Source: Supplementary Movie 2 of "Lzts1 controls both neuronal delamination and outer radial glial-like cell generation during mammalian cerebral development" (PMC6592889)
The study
Lzts1 is associated with microtubule components. The authors raise or remove it in embryonic mouse cerebral wall cells and study how cells behave relative to the apical (ventricular) surface.

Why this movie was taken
It is one of the live recordings of apical radial glia-like cells forced to express Lzts1; Movie 4 is the control. Mouse embryos were electroporated at E12 with pCAG::Lzts1 (1.0 µg/µl in the matching figure panel). Slices were cultured 8–24 h later and imaged by confocal microscopy. Labelling was sparse: membrane-targeted Lyn-EGFP shows cell shape; the supplement also lists H2B-mRFP (chromatin). The movie is a single greyscale panel, probably Lyn-EGFP, but the channel is not stated. Cyan dots near the bottom of the first frame are not explained; they may mark the apical surface. The clock runs 00:00 to 10:00, most likely hours:minutes. Scale bar 50 µm.

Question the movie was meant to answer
How do the cell body and processes of an Lzts1-overexpressing cell behave over time, and does the cell divide, and if so where?

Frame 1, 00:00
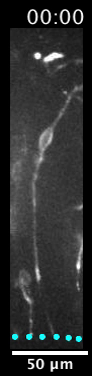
The embryonic mouse cerebral wall is built from apical radial glia, progenitors that span it from the ventricular surface to the basal side. An apical endfoot, held by adherens junctions, anchors each one. Its nucleus normally travels basally for S phase and returns to the ventricle for mitosis. Differentiating cells instead let go of the surface, withdraw the apical process and move basally, either as neurons or as progenitors that can divide away from the ventricle. Lzts1 is associated with microtubule components, so forcing its expression asks whether a cell is pushed from the anchored state to the departing one.

The central cell has the bipolar form of a radial glial cell. Its spindle-shaped soma sits roughly 130 µm from the dots, if they mark the ventricular surface, and its outlined rim and darker interior fit membrane-targeted Lyn-EGFP. A basal process climbs obliquely from it, while the long apical process narrows from view after a bright swelling about 35 µm short of the surface. A faint thread lies beyond, on the same line, and runs down to the surface. The swelling could be a thickening on a process that is still attached, or a retracting tip with the thread belonging to another cell; the alignment favours the first. A neighbour's soma lies lower, with a process that appears to reach the surface. No cell is rounded for mitosis, and a single frame cannot show movement.

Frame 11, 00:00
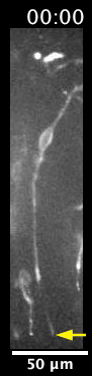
The cells have not changed: the clock still reads 00:00 and only the annotation differs. With the dots gone, the neighbour's process can be seen ending in a small bright spot at the level they marked, and the faint thread stops at that same level, as two apical endfeet at the ventricular surface would.

The arrow points at the thread's end, so the authors probably regard it as the central cell's apical endfoot. That supports reading the bright swelling as a thickening along a still-attached apical process. Membrane and cytoplasm could be gathered there above a very thin distal segment, but some 20 to 25 µm between swelling and thread shows no clear label, so continuity is unproven. The process may leave the focal plane there, or the thread may belong to another cell. If the two are joined, the cell starts anchored, and any withdrawal should begin with the thread's end leaving the surface.

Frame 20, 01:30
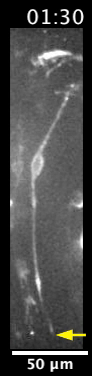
The central cell is moving its soma toward the ventricle, not away from it. It barely shifts for about 30 minutes, then travels some 17 µm apically over the next hour, while the endfoot mark and the basal branches hold nearly still, so tissue drift cannot explain the move. The basal process lengthens behind it and stays slender, and the soma stays spindle-shaped with no mitotic rounding.

The apical process is filling toward the surface at the same time. The front of its bright swelling advances about 8 µm apically, mostly in the first hour, and a faint extension now reaches to within a few micrometres of the thread, which still ends at the arrow. A retracting tip would go the other way. One continuous, anchored apical process is therefore much more likely, with membrane and cytoplasm probably being pushed or carried into its thin distal segment.

In other work, dynein recruited to the nuclear envelope drives the apical return of radial glial nuclei in late G2 (PMC10022797). That probably fits here, though cell-cycle phase is not shown and a non-mitotic excursion remains possible. The neighbour's soma and process become patchy, from degeneration or from leaving focus.

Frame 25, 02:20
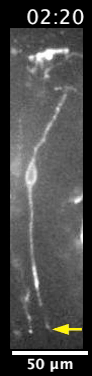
The central cell's apical move is slowing: its soma advances only about 6 µm in 50 minutes, well below the pace of the previous hour. It remains a little over 100 µm from the ventricular surface with no mitotic rounding. The basal branches hold their level while the basal process becomes slightly bent, perhaps because tension along it has eased. A pause in G2 return is possible, but so is a failing one.

The more telling site is the apical end. At 02:00 the bright process and the distal thread are almost continuous, the best evidence so far that the cell is attached. By 02:10 the bright front has pushed to about 15 µm from the surface and a bead stands out on the thread some 10 µm from the surface. Ten minutes later the front has drawn back about 4 to 5 µm, and the thread's tip is curved and perhaps 3 µm farther basal, while the neighbour's presumed endfoot stays at the surface. The authors' arrow follows the tip. A process that beads and then shortens at its end could be loosening its endfoot, which forced Lzts1 might favour, but a single step near the flicker limit cannot establish detachment. Gaps in the label could mean thinning membrane or a process dipping out of focus, so breakage is not shown either.

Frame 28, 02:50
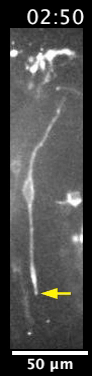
The central cell now appears to have let go of the ventricle. The thin distal thread breaks up between 02:20 and 02:40, and the remaining apical process ends in a blunt, bright tip that withdraws steadily, about 7 µm from 02:30 to 02:50, to some 26 µm from the surface. The abrupt step is loss of the thread; retraction of the thicker shaft is gradual.

The bead that had formed on the thread stays behind as an isolated spot, at the same place about 10 µm from the surface. The process has therefore probably broken and left a piece of its distal segment in the tissue. In chick spinal cord, newborn neurons likewise shed the apical tip by actomyosin-driven abscission after N-cadherin falls (PMC5653239). Here the site of any cut, the junctions and the ciliary membrane are all unlabelled, and a single cell cannot show that Lzts1 caused it.

The soma meanwhile moves about 10 µm apically, so the slowing I noted was a pause, not a failing movement. Soma and tip approach each other, shortening the apical process from both ends. A nucleus that keeps moving without a visible surface anchor is probably drawn along microtubules within the process. The soma remains spindle-shaped, with no sign of mitosis.

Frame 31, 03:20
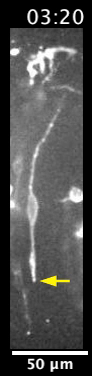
The detached cell keeps reeling in its apical process: the tip withdraws about 8 µm in 30 minutes, to roughly 33 µm from the ventricular surface. Most of this comes in the first 20 minutes, then the tip slows. The swelling travels basally with it, so the terminal segment is being hauled back, not merely fading. The neighbour's endfoot stays fixed, which excludes drift, and its process is clearer again, making loss of focus likelier than degeneration. The small spot also stays put, which fits a shed fragment but does not prove one.

The soma advances apically by another 11 µm or so, bringing soma and tip from about 68 to 49 µm apart. Nuclear movement therefore persists without visible anchorage, consistent with microtubule motors acting inside the process, while actomyosin contraction may pull in the tip. Neither is labelled here. The trailing basal process becomes more beaded, perhaps as membrane redistributes along it. The soma remains spindle-shaped, with no mitotic rounding.

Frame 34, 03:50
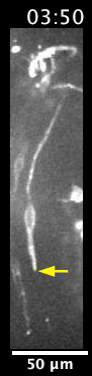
The detached cell is still withdrawing its apical process, now at a steady pace: the tip retreats about 7 µm in 30 minutes, to roughly 41 µm from the ventricular surface. The neighbour's endfoot and the small spot hold still. At about 2.5 µm every 10 minutes the tip is slower than just after release, but it has not stopped.

The soma still moves apically, by about 7 µm, less than its previous advance but equal to the tip's retreat, so the process continues to shorten from both ends. Soma and tip are some 35 µm apart. The terminal swelling flattens as the shaft between it and the soma thickens, leaving a nearly even, stout process. Membrane and cytoplasm are probably being packed into a shorter length, as expected if the process contracts rather than breaks apart.

The basal process loses most of its beads, which weakens my suggestion of lasting membrane redistribution there. The soma becomes slightly shorter and blunter basally, but remains elongated. That could precede rounding or simply follow slower nuclear movement; mitosis is not shown.

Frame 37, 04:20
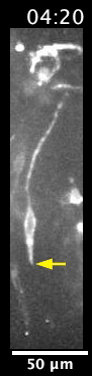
The detached cell is still drawing soma and apical tip together, but both are slowing. The tip withdraws about 4 µm, half its previous retreat, to roughly 45 µm from the ventricular surface, while the soma advances another 3 µm or so apically. The separation falls to about 28 µm. The neighbour's endfoot and the small spot hold their level, so the movement belongs to this cell.

The remaining process changes from an even, stout shaft into a taper: a bright thickening builds just apical to the soma and the distal end narrows. Membrane and cytoplasm are probably being drawn from the tip into the base of the process. The swelling could also house the centrosome ahead of the nucleus, as in migrating neurons, but no marker shows this.

The soma is again pointed basally, so the blunting I noted at 03:50 was not the start of rounding. It remains a spindle well away from the ventricle, with no sign of mitosis.

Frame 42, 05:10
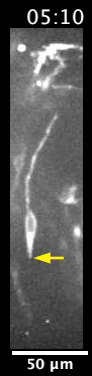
The detached cell has parked its nucleus and is folding in the last of its apical process. The soma holds about 75 µm from the ventricular surface, so the apical nuclear movement that outlasted detachment has stopped. The tip still withdraws about 4 µm, mostly in the first 20 to 30 minutes, and then nearly stalls some 50 µm from the surface. The swelling and its narrow tail merge into a short, bright cone pressed against the dark oval that is probably the nucleus. This fits membrane and cytoplasm packing into the process base, possibly around the centrosome, though nothing marks it.

The visible end of the basal process recedes roughly 8 µm toward the soma. It may be retracting or leaving the focal plane; the gap makes continuity with the bright branches uncertain, and they may belong to another cell. The neighbour's process dims, but its endfoot spot keeps its level.

The soma remains a spindle, without rounding. A stalled nucleus could precede division away from the ventricle or basal migration, and neither is shown yet.

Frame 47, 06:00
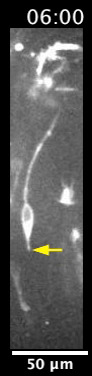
The detached cell has reversed direction and is now carrying its soma basally. It wavers until about 05:30, then soma and apical tip both travel roughly 5 µm away from the ventricle over 30 minutes, reaching about 79 and 55 µm from the surface. Their separation barely changes, so the cell is translocating as a unit, no longer folding in its apical process. The bright cone broadens next to the presumed nucleus and leaves a thin trailing tail, as if cytoplasm is moving forward out of the process remnant. Microtubule motors or rear contraction could drive this, but neither is labelled.

The basal process bows smoothly and its faint end reaches farther toward the branches again, so the recession I noted at 05:10 was more likely loss of focus than retraction.

The neighbour's process now ends in a bulb about 17 µm short of the surface, and its endfoot spot fades. It may be starting to detach, but that spot has flickered before. The central soma shows no mitotic rounding, and 5 µm cannot yet establish sustained migration.

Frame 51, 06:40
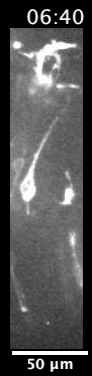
The detached cell makes an abrupt basal leap. Its nucleus hardly moves until 06:20 and its soma gains only about 3 µm by 06:30, but the soma then jumps roughly 15 µm in 10 minutes, to about 95 µm from the ventricular surface. The neighbour's process end and the small spot hold still, which excludes drift.

Before the jump, the apical remnant shortens as the soma grows plumper, its contents probably absorbed into the cell body. Bright patches break up the dark, presumed nuclear oval. During the jump the basal process straightens and its base thickens, suggesting tension and cytoplasm pushing into it, while a thin apical tail trails behind.

This settles the doubt about basal movement. In other work, basal radial glia make a similar actomyosin-driven jump, mitotic somal translocation, just before dividing; neuronal nuclei also advance in jumps. The compact soma makes division worth watching for, but it is not fully round, and neither chromosome condensation nor cytokinesis is shown.

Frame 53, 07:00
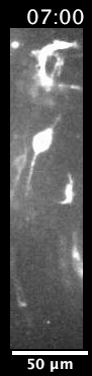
The detached cell is in full somal translocation. Its soma covers about 22 µm in the first 10 minutes and 10 µm in the next, ending roughly 127 µm from the ventricular surface, so the leap at 06:40 began a run that is now slowing. It moves along its basal process, whose visible end stays nearly fixed as the stretch ahead of the soma shortens. Behind, the apical tail is drawn out to nearly 30 µm with its tip in place. By 07:00 only the part nearest the soma is still continuous, but a bead stays close to the old tip, so the tail is probably being stretched thin rather than pulled along. The soma is thus moving within a process that largely stays where it was. Actomyosin contraction probably drives a run this fast, as in the myosin II- and ROCK-dependent translocation of basal radial glia (PMC6710321), but it is unlabelled here.

The soma also swells to about 13 µm wide, and the dark, presumed nuclear area shrinks and vanishes. That fits mitotic entry with nuclear envelope breakdown, and makes pre-division translocation likelier than neuronal migration. Saturated membrane signal from a rounder cell could also hide the nucleus, though; the soma still tapers at both poles, and no division is shown.

The neighbour's process end retreats about 3 µm, weakly supporting detachment.

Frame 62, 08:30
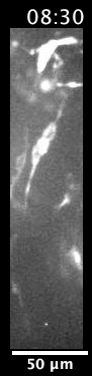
The detached cell has divided away from the ventricle, making it a basal progenitor rather than a migrating neuron. Its soma stops, rounding into a sphere about 14 µm across by 07:30 to 07:40. At 07:50 it lengthens along the apicobasal direction to about 16 µm with a shallow waist, as anaphase elongation and an early cleavage furrow would produce. By 08:00 the long axis has tilted to about 40 degrees, in line with the processes. By 08:30 two dark ovals, probably daughter nuclei, lie about 15 µm apart with bright membrane between them. This supports my reading that the fast run was pre-division translocation. Chromatin is not visible, the waist is slight, and abscission is unproven.

The pair sits about 125 µm from the surface, one daughter basal to the other along the old process axis, as is common after basal radial glia translocate and divide. Both processes thin to beaded threads during rounding, then brighten along the same lines, probably as membrane flows back out of the rounded body. The cell therefore seems to keep both through mitosis. Lzts1's causal role still needs the control.

The neighbour's bulb withdraws another 11 µm, but a faint thread trails toward the surface spot until 08:20, so release remains uncertain.

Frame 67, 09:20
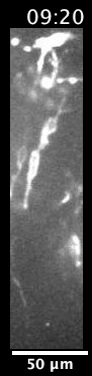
The division has produced two separate-looking daughters, which confirms that this cell was a progenitor dividing away from the ventricle. The bright membrane between them narrows to a neck around 09:00 to 09:10 and to a slender contact by 09:20. Midbody abscission remains unproven, since such a contact could be a bridge or simply touching cells.

The daughters' dark, presumed nuclei move from about 15 to nearly 30 µm apart, one basally and one apically by similar distances. The basal daughter keeps the basal process; the apical daughter keeps the apical remnant, whose small bright tip stays some 85 µm from the surface. The apical nucleus therefore moves into a process held in place, probably along its microtubules. The daughters thus inherit different processes, but their fates are not shown.

The neighbour's bulb flattens into a thin process whose end holds about 20 µm short of the surface, so the withdrawal I noted was probably contents shifting within the process rather than its tip retreating.

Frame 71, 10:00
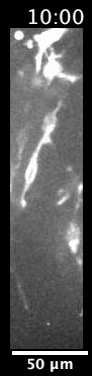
The two daughters keep separating but stay joined by a thin strand, so their nuclei are parting faster than the cells release each other. The dark, presumed nuclei move from nearly 30 to about 38 µm apart, the apical one now doing most of the travelling. The narrow waist stretches into a smooth strand as the apical daughter becomes a spindle with a process at each end. This may be an intercellular bridge being drawn out, or a new basal process still touching its sister. Abscission is therefore unresolved when the movie ends.

The apical daughter's tip holds about 85 µm from the surface, so neither daughter has regained the ventricle. The basal daughter keeps its short basal process, but its soma dims, perhaps leaving focus.

Among the bright basal branches, a rounded body enlarges and shifts roughly 9 µm basally, meeting a side process. It behaves like the soma of a separate multipolar cell, strengthening my doubt that those branches belonged to the dividing cell. Neither daughter's fate nor Lzts1's causal role is settled here.

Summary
Apical radial glia span the cerebral wall, anchored to the ventricle by an apical endfoot while the nucleus travels within the process. This Lzts1-expressing cell probably began attached: its apical process filled toward the surface and met a faint thread ending there (most continuous at 02:00), while its soma moved apically from about 130 µm away. The thread beaded at 02:10 and broke up between 02:20 and 02:40, leaving the bead behind, and the blunt tip then withdrew. The soma kept moving apically, so the process shortened from both ends until about 05:10, with the soma parked about 75 µm from the surface. From 05:30 the cell moved basally, slowly at first, then about 47 µm between 06:30 and 07:00, resembling the mitotic somal translocation of basal radial glia. It rounded by 07:30–07:40, lengthened with a shallow waist at 07:50, and held two presumed nuclei by 08:30, about 125 µm from the ventricle. The daughters separated but remained joined by a strand at 10:00. Actomyosin and microtubule motors probably powered these movements, but neither was labelled.

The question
For this cell, the answer is largely clear. It withdrew its apical process (02:30–05:10), moved its soma apically and then rapidly basally along a retained basal process (05:30–07:00), and divided about 125 µm from the presumed ventricular surface, without returning there. The frames at 02:50, 04:20 and 07:00, with rounding at 07:30–07:40, the waist at 07:50 and paired daughters at 08:30–10:00, show the sequence. Initial attachment is only probable because the distal thread was faint. Chromatin was not visible, abscission was unresolved, and daughter fates are unknown. The control cell in Movie 4 behaved differently: it kept its endfoot, brought its soma down about 50 µm, rounded at the ventricular surface near 02:00 and divided there by about 02:25. That fits an effect of Lzts1, but two cells cannot prove one. The other Lzts1 cells also differ: one withdrew without dividing in view (Movie 1), and one reached the surface, then jumped basally and divided with its apical process still in place (Movie 3).

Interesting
First, the soma moved apically for nearly two hours after the thread broke, then reversed before division. Nuclear transport may not need a surface anchor. In other work, apical return uses dynein and Lis1, whereas mitotic somal translocation depends on myosin II and ROCK (PMC6710321), so the reversal may mark a switch between the two. The movements are clear; the mechanism is a guess. Imaging the centrosome, myosin and a cell-cycle reporter, with dynein or myosin II inhibition, would test it.

Second, the spot left near the surface first appeared as a bead on the distal thread and then stayed there to the end, about 10 µm from the surface. The cell probably left part of its distal process behind, reminiscent of chick spinal cord abscission, where the apical tip is shed and the centrosome retained (PMC5653239). Confidence is moderate for a fragment and low for that mechanism. Labelling ZO-1, N-cadherin, the centrosome and the ciliary membrane during detachment would tell.

Third, the basal daughter kept the basal process and the apical daughter the apical remnant, while a strand joined them at 10:00. Inheritance is fairly secure; its meaning is not. Basal process inheritance has been linked to stem cell fate in mouse apical radial glia, but did not predict fate in human basal radial glia (PMC11098750). Midbody labelling, photoactivated GFP transfer, and longer tracking with Sox2, Tbr2 and neuronal staining would test whether process inheritance or late abscission matters here.

